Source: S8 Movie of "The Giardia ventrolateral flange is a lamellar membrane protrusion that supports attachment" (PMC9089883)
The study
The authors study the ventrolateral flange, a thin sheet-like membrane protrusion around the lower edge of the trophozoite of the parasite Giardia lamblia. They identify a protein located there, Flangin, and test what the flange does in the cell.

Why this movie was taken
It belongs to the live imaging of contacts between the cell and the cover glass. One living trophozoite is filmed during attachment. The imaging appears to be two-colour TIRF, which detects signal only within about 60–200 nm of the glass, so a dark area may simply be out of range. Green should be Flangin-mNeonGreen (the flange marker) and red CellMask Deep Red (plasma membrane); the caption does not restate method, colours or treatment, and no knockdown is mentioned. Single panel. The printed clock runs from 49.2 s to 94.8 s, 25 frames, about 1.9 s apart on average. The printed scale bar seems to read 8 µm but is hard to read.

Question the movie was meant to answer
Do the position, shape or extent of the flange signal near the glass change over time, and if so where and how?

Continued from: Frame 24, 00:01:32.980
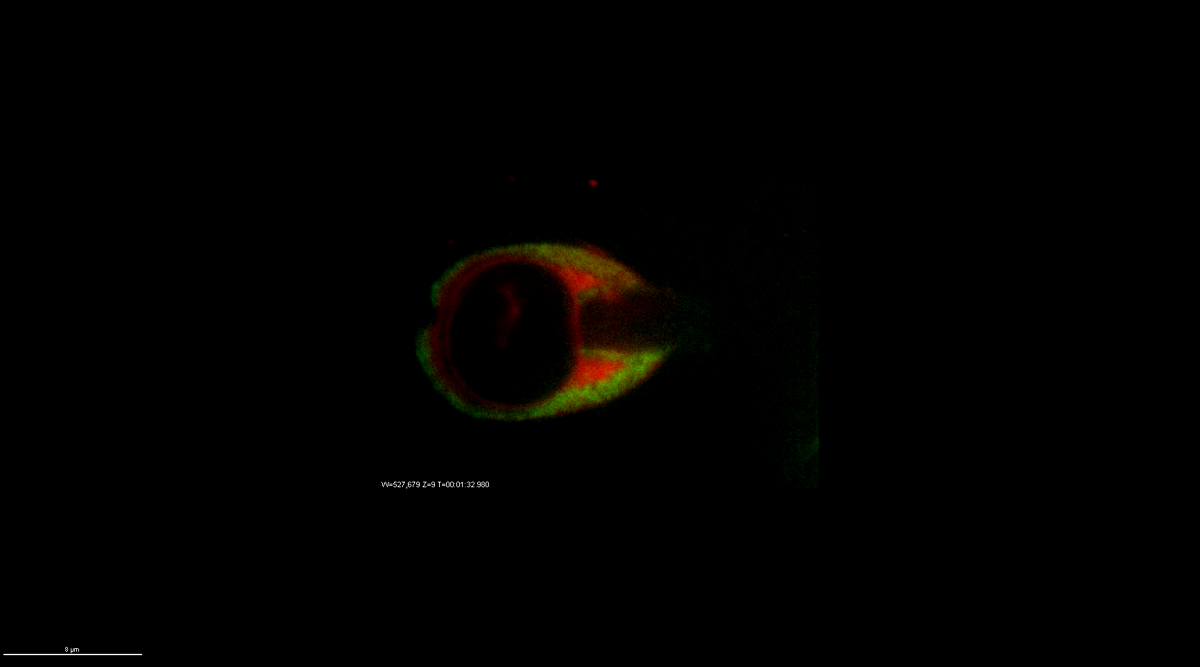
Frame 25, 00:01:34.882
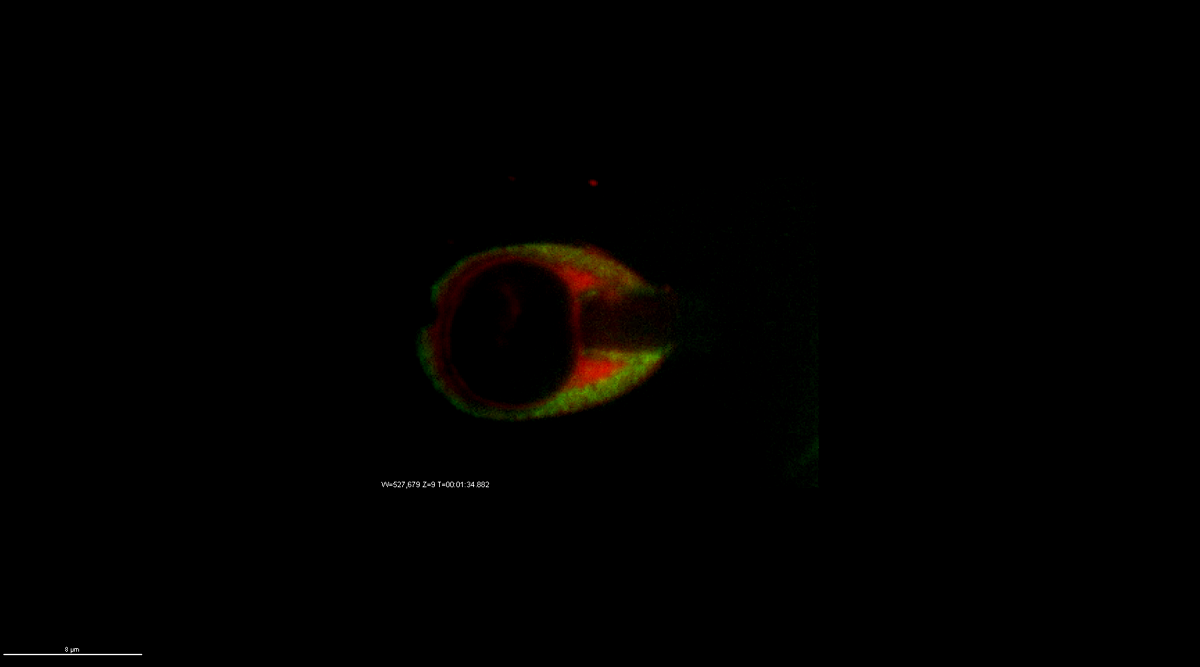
The bare area lifts again within two seconds, so the slow press I described was also temporary. Its CellMask band dims to a faint curve and the extension nearly disappears, while the shields stay close to their previous brightness and the rear rim dims only modestly. The centre of the cell body probably flexes up and down within the sealed rim.

The opened flange does not follow: Flangin still fills its smooth sheet, now more than nine seconds after it opened. On the opposite flank, faint Flangin reaches slightly farther at the rear tip and a small CellMask spot shows again just beyond it. This may be a slight dip of the tip or a flagellar base, but one frame cannot separate these.

Across the movie, the flange changed its contact in one clear episode: it spread outward from the rear tip of one flank toward the disc and had not gone back by the end. The anterior gap and disc rim persisted, so attachment tolerated that reshaping. What drove it, and whether it helps the cell grip, remains unanswered here.

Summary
The trophozoite holds the glass with its ventral disc, whose rim stays sealed throughout, while the more flexible membrane around and inside it changes contact. Flangin marks a thin skirt around this grip, narrow anteriorly and broader at the rear.

From 49.2 to 72.1 s the flange keeps its extent, while body membrane beside the ventral groove presses down and lifts repeatedly. Trailing flagella flicker near the glass behind the tail until about 60 s, then leave range. By 74.0 s the rear tip of the narrower flank has spread outward by about 0.6 µm. The opening creeps toward the disc until 83.5 s, and by 85.4 s the rest of that flank opens into a smooth, convex sheet that lasts to 94.9 s. Until then the part not yet open stays in place, which gives the outline a passing notch; no edge is drawn inward.

The bare area repeatedly nears the glass, most extensively at 81.6 s. The cell remains attached, so its grip tolerates local reshaping of the flange.

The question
Yes: the flange signal near the glass changes in shape and extent, mainly at the rear of one flank. It opens outward in two fast steps, between 72.1 and 74.0 s at the tip and between 83.5 and 85.4 s alongside the shield, with a slow advance between them. The sheet widens from about 0.75 to 1.2-1.5 µm and its Flangin-positive area from about 8 to 14-15 µm², roughly matching the width of the opposite flank. That flank holds its width of about 1.2 µm; only its rear tip fades from range, and partly returns at the end. The anterior gap persists.

The movie answers where and when clearly, but how only partly. CellMask follows the new edge, so membrane contact changes, but TIRF cannot separate unfolding, spreading or lowering of the sheet. One cell, without a knockdown, cannot show the cause or any effect on attachment strength.

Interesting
1. The flange opens from the tail end toward the disc, pauses partway, and finishes suddenly at the width of the other flank. A folded or raised margin releasing in stages would do this, and a CellMask-poor pocket at the moving boundary fits a lifted fold. In other work the flange lies flat on the substrate [PMC3150270], so the narrow state may be the unusual one. I am confident of the direction and the widening, not of the mechanism. Simultaneous TIRF and fast volumetric imaging of many cells could separate these.

2. Flangin borders the groove side of the lateral shield. On the reshaped flank this strip brightens and joins the spread tip, suggesting that Flangin-supported membrane may wrap around the shield. Confidence is moderate; electron tomography with Flangin labelling could test for a second fold or a flagellar exit site.

3. Bare-area contact rises and falls while the rim holds its position. It follows the brightness of the rear rim closely, but the groove-side patch only occasionally, so the disc region probably moves as a unit while the membrane behind it flexes separately. I am fairly sure of the fluctuation, less of its cause. Interference microscopy would measure height, and imaging flagella while inhibiting their beating would test the driver.

